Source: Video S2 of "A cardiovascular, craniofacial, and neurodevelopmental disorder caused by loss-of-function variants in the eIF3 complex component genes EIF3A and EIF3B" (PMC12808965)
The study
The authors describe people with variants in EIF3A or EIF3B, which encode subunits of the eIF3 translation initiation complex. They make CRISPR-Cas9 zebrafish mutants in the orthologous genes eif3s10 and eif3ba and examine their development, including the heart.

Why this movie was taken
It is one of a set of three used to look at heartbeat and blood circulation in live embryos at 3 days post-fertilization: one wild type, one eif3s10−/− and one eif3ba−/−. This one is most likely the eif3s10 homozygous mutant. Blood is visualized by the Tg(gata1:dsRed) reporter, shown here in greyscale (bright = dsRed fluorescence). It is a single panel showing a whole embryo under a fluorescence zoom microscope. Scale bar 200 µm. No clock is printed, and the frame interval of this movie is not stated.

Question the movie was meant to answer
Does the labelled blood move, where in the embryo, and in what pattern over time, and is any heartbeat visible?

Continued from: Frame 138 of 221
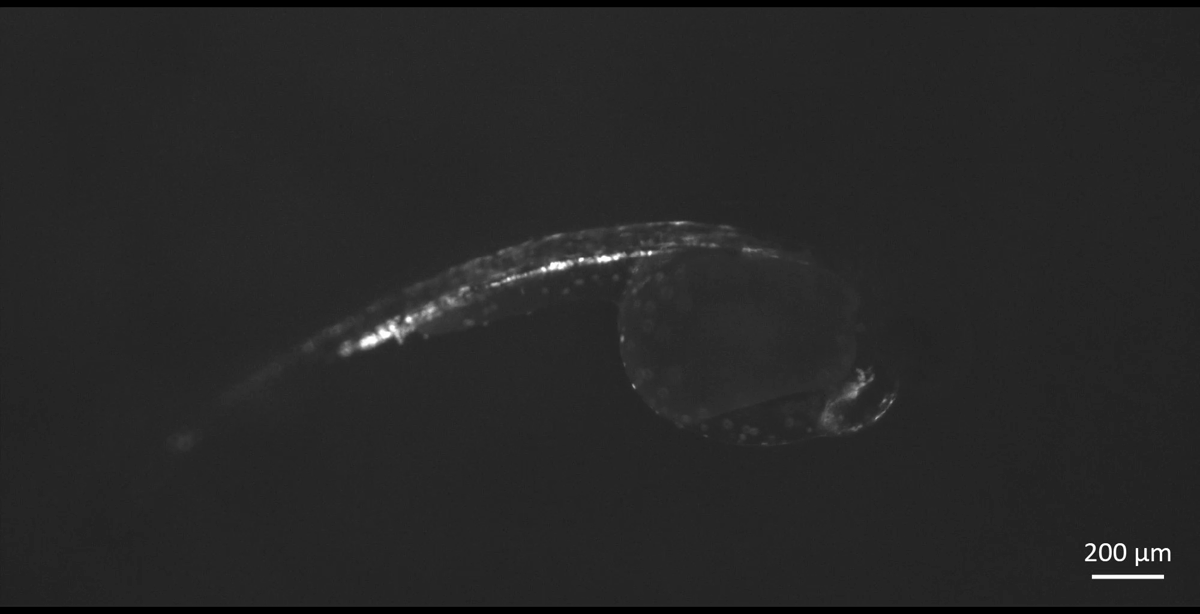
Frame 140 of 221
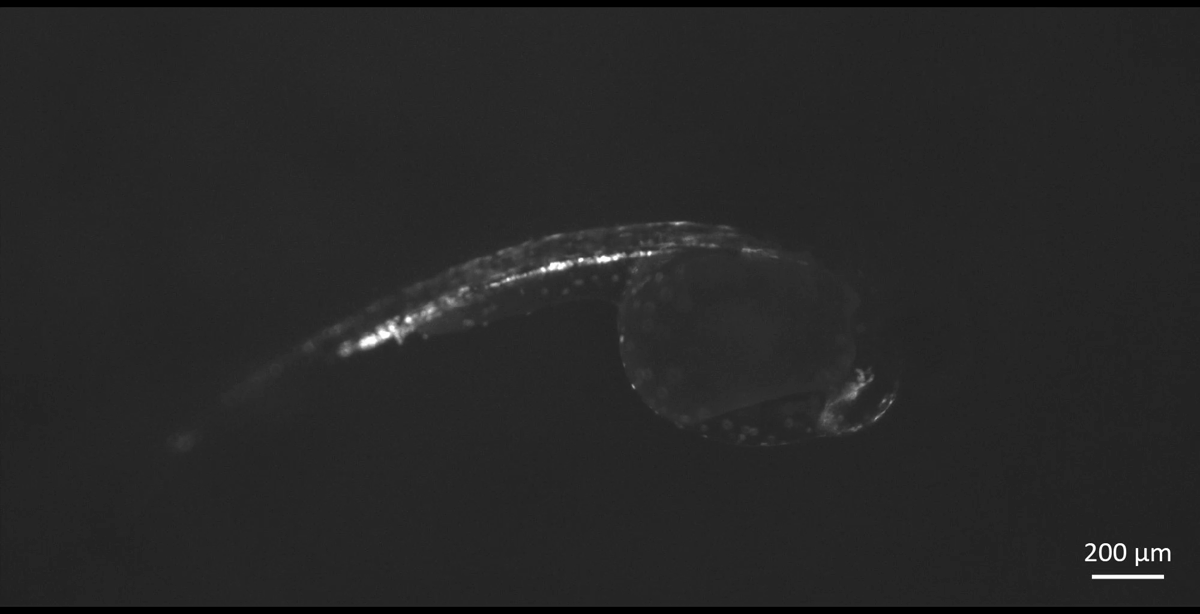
The red cells remain stalled over these two steps. The axial clumps and the gap in the column above the yolk keep their form, and the heart is at the end of its pause, with a first slight shift in the labelled patch that may be the start of the next beat.

The return side of the circuit is quiet too. At 3 days, venous blood normally streams over the yolk surface through the common cardinal veins into the heart, and a broad labelled stream does so in the wild-type companion movie. Here, no labelled stream crosses the yolk, and the few bright points on its trunk-side margin stay fixed. They may be stranded red cells or labelled skin cells, but they are not being carried toward the heart.

The heart is therefore receiving no visible inflow of red cells, and a heart without inflow has little to eject even though its muscle contracts. Stasis could thus come from a weak pump or from an interrupted circuit, and this interval does not separate them.

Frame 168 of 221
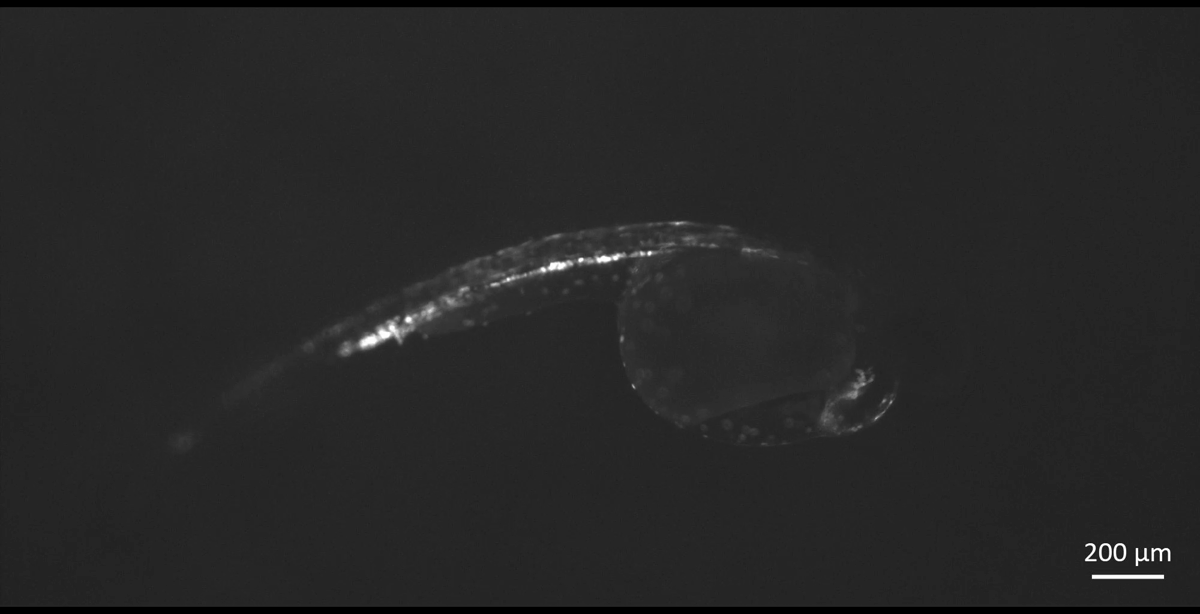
The heart beats twice over this interval, and the red cells in the trunk still do not move. The labelled patch at the head end contracts fully at about frame 145 and again at about frame 166, 21 frames apart, and is partly relaxed as the interval ends. Each time its middle bows away from the yolk and shortens into a clump, then returns to the same slender streak. The beaded arc beside it keeps its place. A form that recurs on schedule is a heartbeat, not settling, tilt or flicker.

The rhythm is steady, with a long rest after each contraction, so the failure of flow is not caused by a stopped or visibly erratic heart here. Its rate cannot be given, because the frame interval is unknown.

The axial clumps, the file of cells and the tail-side pool with its ventral spur all stay fixed, and nothing moves over the yolk. The beating heart therefore drives no visible blood into the trunk, because its output is too weak or its path is blocked or unconnected.

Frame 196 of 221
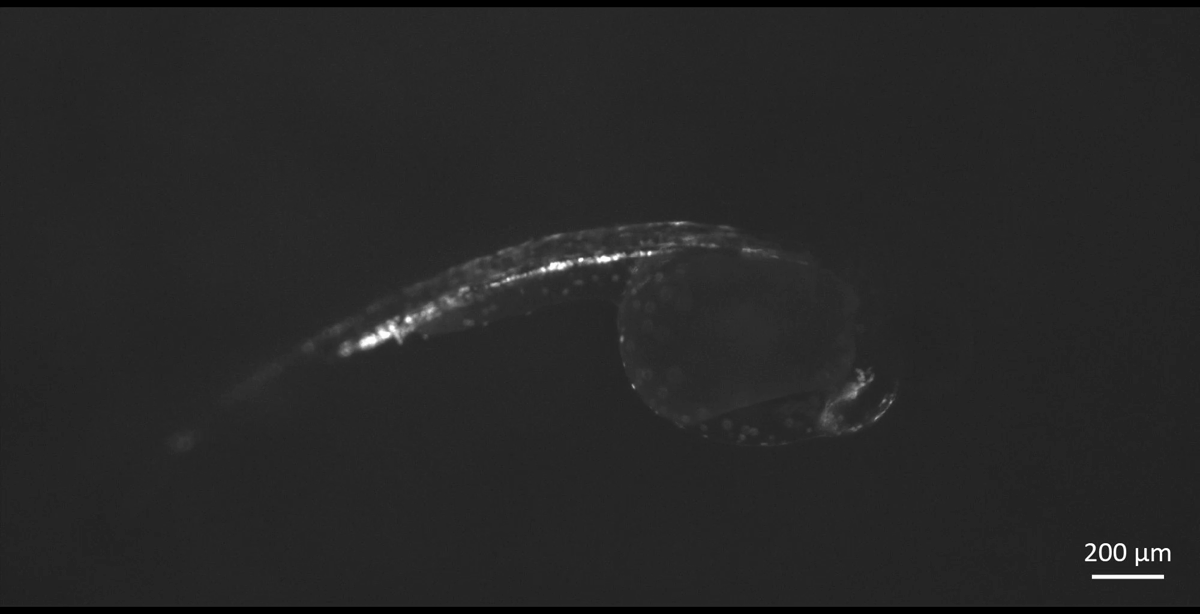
The heart finishes relaxing, rests, and beats once more at about frame 186-187, again 21 frames after the last beat. The red cells in the trunk still do not circulate. The axial clumps, the beaded file and the tail-side pool keep their arrangement, and no stream appears over the yolk.

The labelled patch at the head end again shortens from a slender diagonal streak to a broader clump and recovers, while the neighbouring arc stays in place. No labelled cells visibly leave the patch or join it, so the contraction only displaces cells that then return to where they were.

The patch spans a dark space bounded by the arc, as a thin, poorly looped heart tube might in a fluid-swollen pericardium, whose outer wall or overlying skin the arc would mark. In other zebrafish mutants, that shape often follows poor heart function, but here neither the heart wall nor the pericardium is labelled.

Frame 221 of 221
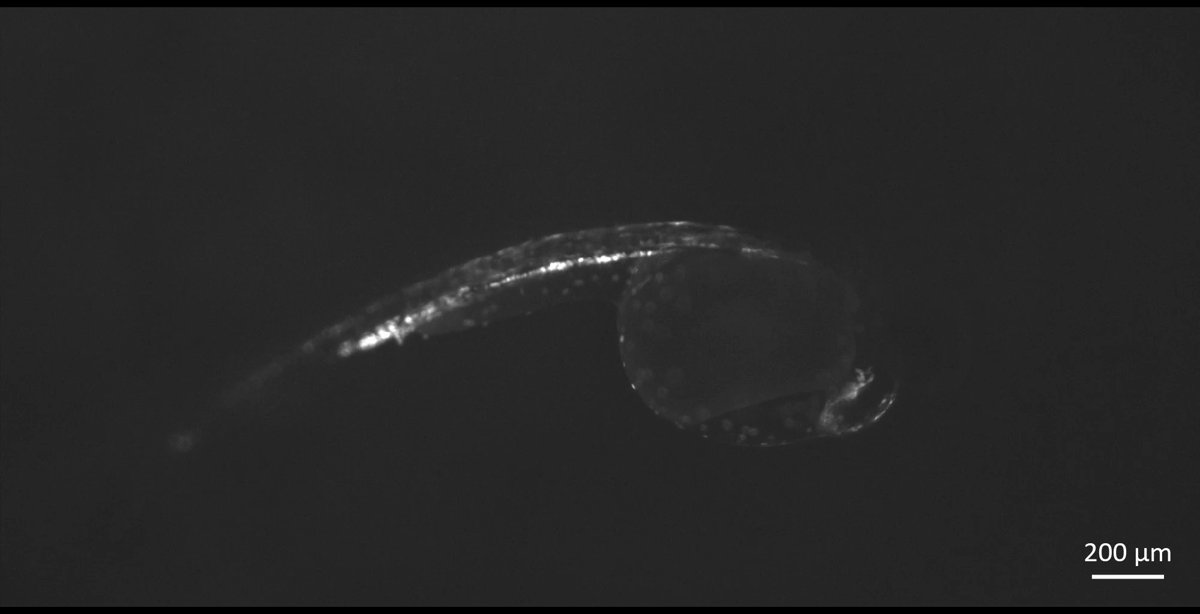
The heart is still beating as the movie ends, and the red cells remain stalled. The labelled patch at the head end contracts at about frame 207, the tenth full contraction since the start, and then rests through the last frames. The neighbouring arc stays put. The axial clumps, the beaded file and the tail-side pool with its spur keep their places, and no labelled stream crosses the yolk.

The ten beats were evenly spaced, and after each one the patch returned to almost exactly the same resting form. The heart therefore has a working pacemaker and conducts each contraction along the tube, but it moves no visible cells onward. A heartbeat is shown; effective circulation is not.

Erythroid cells formed and made dsRed, so early blood specification did not fail completely. Maternally supplied eIF3 may have supported those stages, with heart or vessel growth suffering later as it ran down. That is a guess: dsRed is long-lived, so its brightness does not report current translation, and one embryo cannot separate a weak pump from an interrupted circuit.

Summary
In a normal embryo at 3 days, the heart pumps red cells down the dorsal aorta, and veins return them through the tail, trunk and over the yolk. In this embryo, probably eif3s10−/−, red cells formed and made dsRed but did not visibly circulate, although the heart beat throughout. From frame 1 to frame 221, the erythroid cells kept the same clumps, gaps and beaded file along the trunk axis, with a dense pool near the start of the tail. No labelled stream crossed the yolk.

The labelled patch at the head end, probably red cells in or against a thin heart tube, contracted ten times, at about frames 19, 40, 60, 81, 103, 124, 145, 166, 186 and 207. The beats were 20.8 frames apart on average (20.4–21.7). Each displaced the patch by up to about 7 µm. The movement travelled some 55 µm in about four frames, from the ventral heart base toward the forked end, probably from inflow to outflow. The patch then relaxed to the same resting shape. The neighbouring arc stayed put. The frame interval is unknown, so no rate in beats per minute can be given.

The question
The movie answers the question. No labelled blood flows in the trunk, in the tail or over the yolk: the trunk pattern is essentially identical from start to end, and averaging over the ten beats shows no rocking there above about half a micrometre. In the wild-type companion movie, the same vessels change from frame to frame as cells stream through them. Very slow flow, or flow of unlabelled plasma, cannot be excluded.

A heartbeat is visible and regular, but it moves labelled cells only back and forth within the patch. The wild-type heart beats about every 14 frames, so this heart is about one third slower if both movies share a frame interval, which is not stated. The study describes slow, weak and irregular beats in its mutants; this one fits a weak beat without forward flow but shows no irregularity over ten beats. The movie cannot tell a weak stroke from blocked or unconnected vessels, and one embryo cannot establish a genotype effect.

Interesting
1. The yolk is about 660 µm long, against about 560 µm in the wild-type companion, and of similar depth. Slow growth or poor yolk use could explain this modest difference, since lipoprotein export from the yolk needs new protein. Confidence is low, as outlines are rough and each genotype is one embryo. Brightfield staging against siblings and Oil Red O staining would test it.

2. Red cells end abruptly near the start of the tail, whereas in the wild type they run nearly to the tail tip in a separate artery and vein. They may have stayed near where they formed, or the tail vessels may be missing or closed. The distribution is fairly certain, though the tail here is out of focus; its cause is not. A kdrl reporter with dye injected into the circulation would separate empty from unconnected vessels.

3. The contraction travels along the patch like the beat of a simple tube, and the patch spans a dark space, as a thin, poorly looped heart in a swollen pericardium might. The travelling movement is well supported because it repeats in every beat; the anatomy is less certain, because neither heart wall nor pericardium is labelled. A myl7:GFP reporter and fast imaging would show the heart's shape and stroke volume. If blood is still when the stroke volume is normal, the fault lies in the vessels.

